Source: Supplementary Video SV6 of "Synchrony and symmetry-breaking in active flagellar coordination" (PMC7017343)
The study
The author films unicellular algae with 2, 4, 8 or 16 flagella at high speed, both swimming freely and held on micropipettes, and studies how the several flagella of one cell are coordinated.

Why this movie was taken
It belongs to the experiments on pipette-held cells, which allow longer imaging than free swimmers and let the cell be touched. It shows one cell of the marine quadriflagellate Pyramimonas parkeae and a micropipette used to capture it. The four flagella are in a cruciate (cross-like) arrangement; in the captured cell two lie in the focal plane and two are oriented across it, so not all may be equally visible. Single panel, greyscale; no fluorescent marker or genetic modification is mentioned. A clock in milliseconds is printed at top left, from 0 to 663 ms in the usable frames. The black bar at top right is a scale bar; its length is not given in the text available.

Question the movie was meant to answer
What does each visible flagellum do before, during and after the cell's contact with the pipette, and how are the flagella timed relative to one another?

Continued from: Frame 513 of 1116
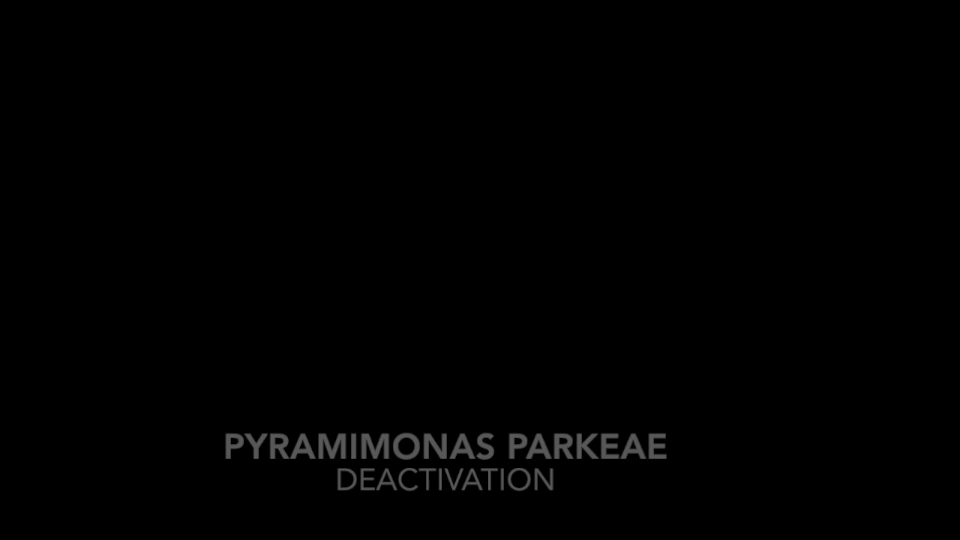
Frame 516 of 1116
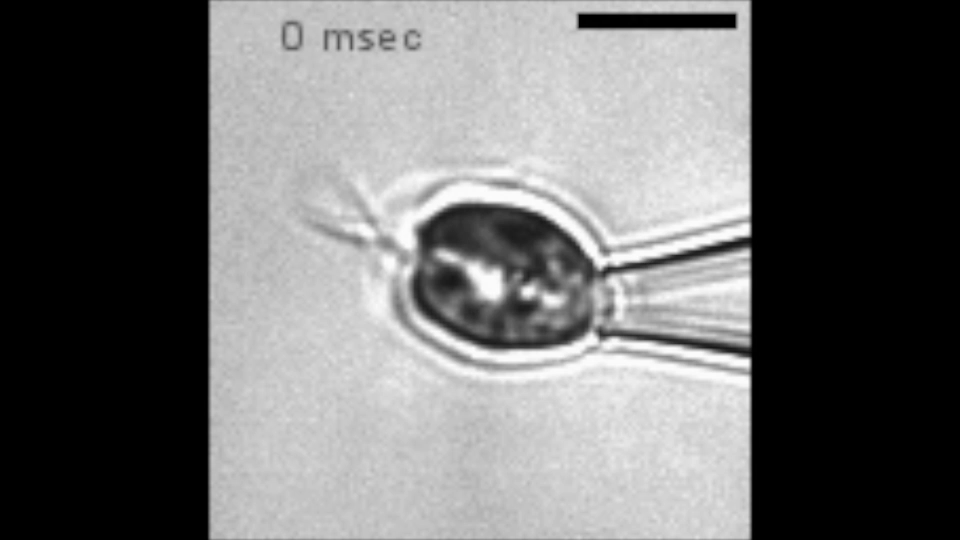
A held cell returns at the start of a new recording, and its flagella are probably active. At least two reach forward from the anterior pit and diverge, with faint ends, instead of lying folded along the body as they did in the resting cell before capture. Forward extension fits the early part of a stroke or the end of recovery, but one moment cannot show movement or phase. A faint line outside the upper flank could be another flagellum swept back, though the halo makes this uncertain, and I cannot count all four.

The non-flagellar end is already seated in the pipette, with a small part of the wall-less cell probably drawn into the mouth by suction. A new capture is therefore unnecessary to explain what follows: if the flagella stop while the hold stays unchanged, maintained contact alone does not keep them beating.

The clock restarts at 0 ms, so neither the cell's identity nor the time since capture is known.

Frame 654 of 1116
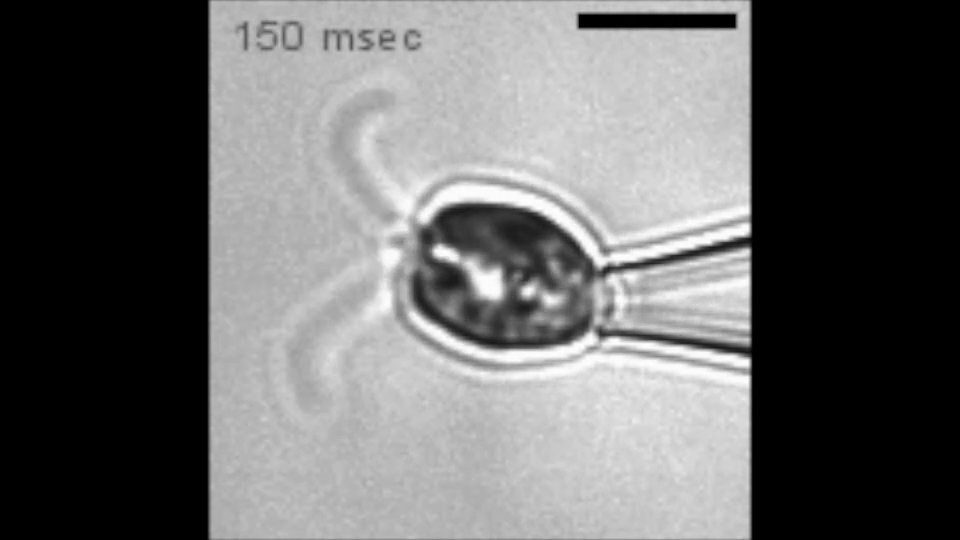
The held cell beats steadily in a trot at about 61 Hz, one cycle every 16 ms. The in-plane pair curls at the anterior, sweeps out and back, and folds along the flanks, while the crossing pair works half a cycle apart and reaches forward as the laterals finish their stroke. The forward strands at 0 ms, which I left unassigned, are therefore the crossing pair at that point of the cycle. The regular period over about nine beats suggests a stable rhythm, probably coupled through the basal apparatus.

The symmetry of the in-plane pair is nevertheless beginning to fail. Until about 66 ms both laterals fold fully against the body between strokes. From about 79 ms the lower-flank flagellum keeps a tip splayed from its flank when its partner has already folded, and it curls less tightly at the anterior, as at 84 and 133 ms. Its frequency stays locked to the others, so its waveform changes before its rhythm does. This could be an early loss of bending in that axoneme, or only a change of beating plane. The hold is unchanged.

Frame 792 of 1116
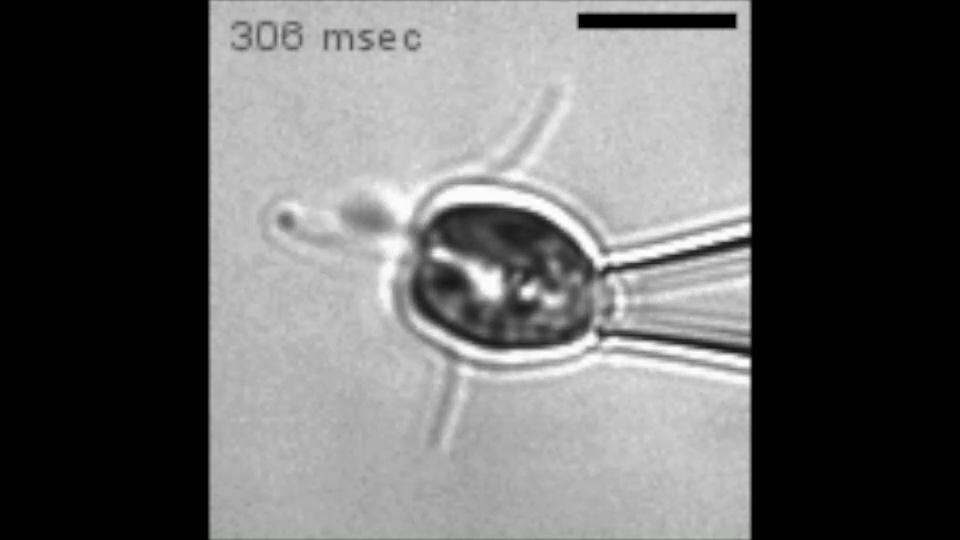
The held cell keeps a trot of about 61 Hz, but its lower-flank flagellum is weakening while the other three stroke on. The upper-flank flagellum still curls tightly, sweeps out and folds in every cycle, and the crossing pair still reaches forward in the opposite half of it.

The lower-flank flagellum reaches less and less far forward during recovery: at 199 ms it still arches ahead, by 281 ms it only makes an S-shaped bend beside the flank, and at 297–301 ms it stays beside the flank while its partner curls and unrolls. It continues to sway in time with the others, now over a short lateral arc. Shutdown of this axoneme has therefore begun as a gradual loss of amplitude, with timing kept. Fewer active dyneins would have that effect, though this is a guess, and its neighbours may be partly moving it.

Basal coupling can evidently preserve the timing of a failing flagellum without restoring its waveform. At 306 ms the crossing flagella probably also differ, one sharp tip lying well ahead of a blurred patch, but depth could cause this. The hold is unchanged.

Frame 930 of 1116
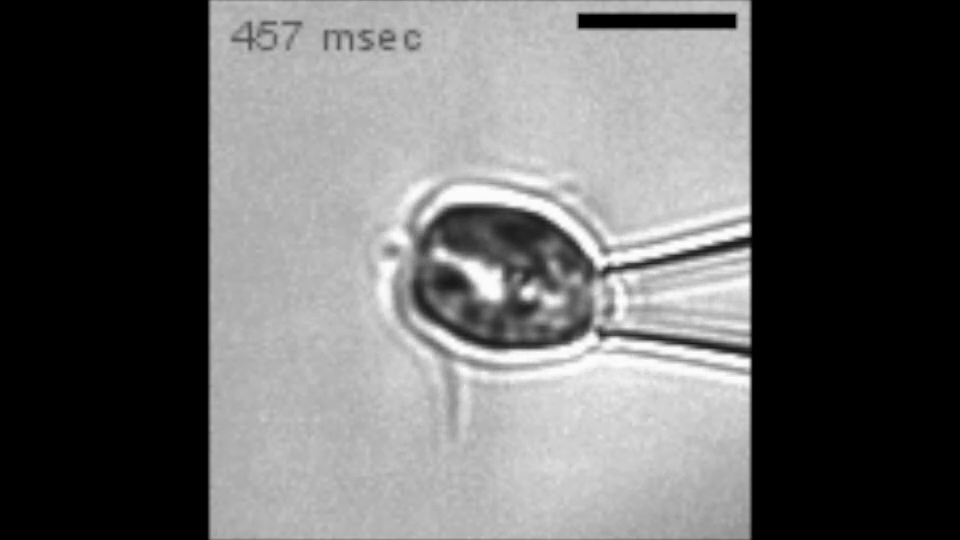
The held cell is shutting its flagella down one after another. The lower-flank flagellum stops first: it makes its last sizable lateral sweeps up to about 337 ms, then hangs splayed, with one weaker sway at about 360–376 ms. Meanwhile its in-plane partner and the crossing pair go on alternating at close to 60 Hz. The crossing flagella stop next: they still reach forward at 377 ms, a strand extends for the last time at 392–394 ms, and from about 401 ms only an end-on spot ahead of the base remains. The blurred patch that accompanied earlier reaches is missing in that last one, so the two crossing flagella may have stopped a beat apart, but depth could hide one.

The upper-flank flagellum strokes on alone, at about 403, 423 and 441 ms. Its cycle lengthens from 16 to roughly 18–20 ms, and it lies folded along its flank from about 450 to 457 ms. The lower flagellum's tip twitches slightly near two of these strokes, probably pushed by its partner's flow or by the body's recoil.

The hold is unchanged, so continued contact does not sustain beating. Basal coupling can time strokes without forcing shared activity; dynein is probably switched off separately in each axoneme.

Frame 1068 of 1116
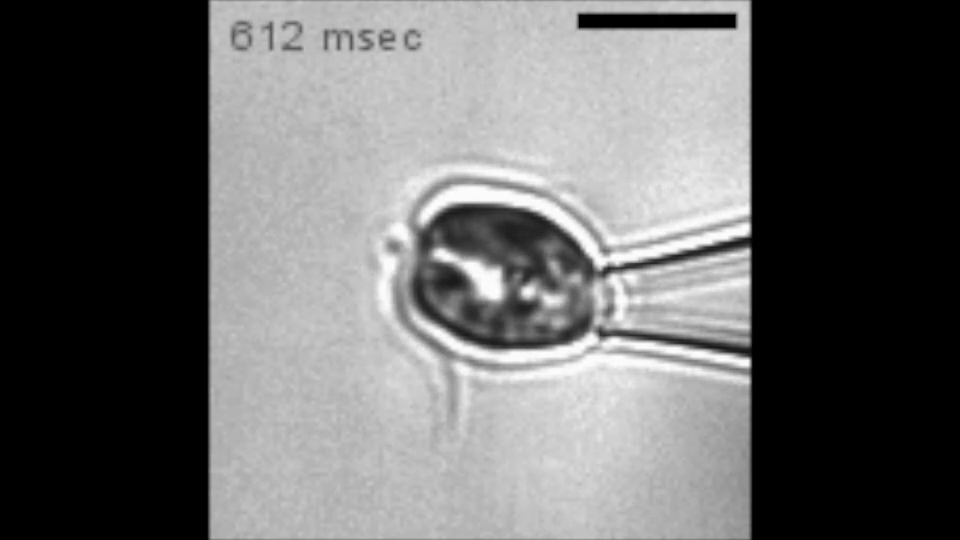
The cell is not quite at rest when this interval opens: its upper-flank flagellum makes one last, solitary stroke. It lifts from the flank at about 463 ms, curls at 466–468 ms, sweeps out at 470–472 ms and is folded back by about 477 ms. This stroke comes about 26 ms after the previous one, against 16 ms during steady beating, so the last active flagellum slows and pauses before it stops. It unrolls closer to the body than before, as expected of a weakening stroke.

After that all visible flagella remain still to 612 ms, about 130 ms or eight beats at the earlier rhythm, so this is a sustained off-state. The crossing pair appears only as an end-on spot ahead of the base, which cannot show whether both of its flagella are fully quiet. The lower-flank flagellum keeps its splayed curve. The tip folded on the upper flank gradually becomes fainter, probably settling against the body or slipping from focus.

With the pipette grip unchanged, continued contact does not restart beating. The axonemes probably remain held inactive by an internal signal, while their shape is maintained by passive stiffness.

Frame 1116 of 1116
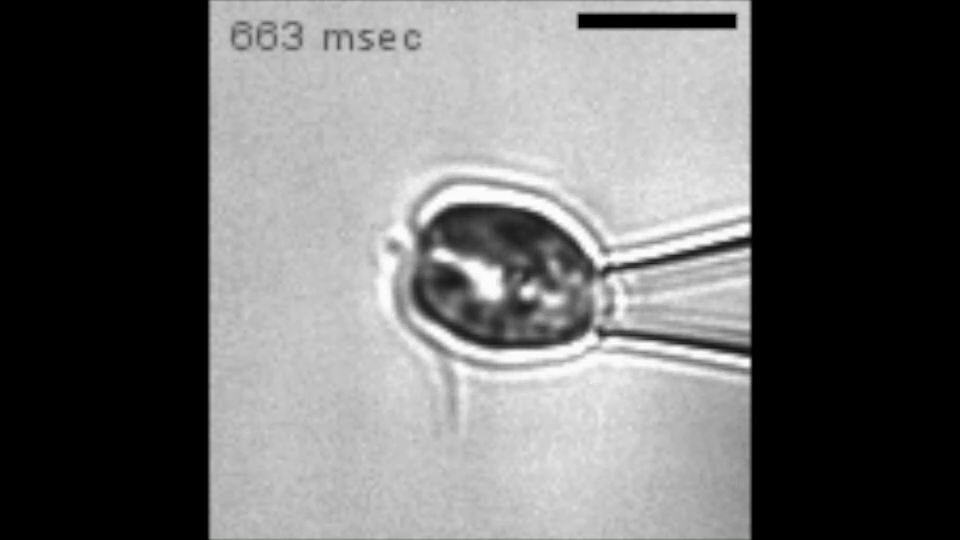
The held cell stays at rest to the end of the recording, with no flagellum visibly restarting. The lower-flank flagellum keeps its splayed curve and the crossing pair the same end-on spot ahead of the base, so the quiet state has now lasted about 185 ms since the last stroke ended near 477 ms, roughly eleven beats at the earlier rhythm. The folded upper-flank flagellum can no longer be separated clearly from the cell outline, but no stroke emerges there.

This strengthens the view that rest is a stable state of the axonemes. With the grip unchanged, contact may trigger beating, as the first recording suggests, but does not by itself sustain it. A transient signal that decays, such as calcium, would fit both, though this is a guess and the two recordings may not be continuous. The staggered stop before this rest indicates that flagella sharing one basal apparatus can be switched off separately.

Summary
This quadriflagellate alga switches between a stable resting state and a coordinated beat. In the first recording, the free cell keeps its visible flagella folded along its body while probably being carried by flow. From about 157 ms suction draws it back, and it seats on the pipette at 230–233 ms. Beating starts within about 4–6 ms of seating, flagellum by flagellum and without a shared rhythm. From 284 ms the cell trots at about 63 Hz: the in-plane flagella stroke as a mirror-image pair and the crossing pair works half a cycle apart, an order thought to depend on coupling through the basal apparatus.

The second recording, whose clock restarts, shows a held cell already trotting at about 61 Hz; matching internal landmarks suggest it is the same cell. Its lower-flank flagellum loses its full recovery curl from about 79 ms while staying in time. The flagella then stop one after another between about 337 and 477 ms, and rest lasts to 663 ms. Contact may start beating, but it does not sustain it. Dynein is probably switched off separately in each axoneme, perhaps as a calcium signal decays; neither was measured.

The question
The movie answers most of this. Before contact, both visible in-plane flagella rest, apart from small posture changes (frames 33–245). After seating, the lower-flank flagellum moves first (237–239 ms), then at least one crossing flagellum (239–241 ms), then the upper-flank one (by 246 ms; frames 247–255). The first beats are mismatched: four curls of the lower flagellum against three of the upper, up to their first joint curl at 284 ms (frame 289). From then on the in-plane pair is nearly synchronous and the crossing pair close to half a cycle away (frames 289–481, and 516 to about 775). During continued holding, the lower-flank flagellum weakens and stops first, with its last sizable sweep at about 337 ms; the crossing pair stops by about 401 ms; the upper-flank flagellum makes four more strokes alone and stops last, at about 477 ms (frames 821–947). Rest persists to frame 1116. The crossing flagella are seen nearly end-on, so the order within that pair is unresolved, and no release is shown.

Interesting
One flagellum fades while its in-plane partner still strokes fully, so mechanical coupling does not force shared activity. Its amplitude falls over many beats while its timing holds, so rhythm and amplitude may be controlled separately. I am fairly confident of the pattern; its cause is unknown. The lower-flank flagellum is both first to start and first to stop. Filming several starts and stops per cell would show whether this order is fixed, perhaps according to basal-body age.

Fast suction flow produces no visible beating, yet beating follows seating within about 4–6 ms. The trigger may be local contact or membrane tension rather than flow. A related octoflagellate responds to touch with all its flagella at once (PMC7616082), whereas this cell starts them in sequence. My confidence in the trigger is low, from one event that could be spontaneous. Repeated touches without suction, flow without touch, and calcium-free medium or channel blockers would test this.

The flagella begin out of step and settle into a trot within three or four beats. The gait may therefore emerge from coupling between flagella that start independently, instead of being set by the command to beat. I am confident of the timing in this one start. Comparing many starts, and cells with damaged basal connecting fibres, would test it.

The lower-flank flagellum rests splayed both before capture and after deactivation, while its partner lies folded. Resting shape may be specific to each flagellum, set by axonemal structure or basal anchoring. My confidence is moderate for the resemblance but low for the cause, because matching flagella across recordings relies on internal landmarks. Tracking marked orientations through repeated rests would test it.

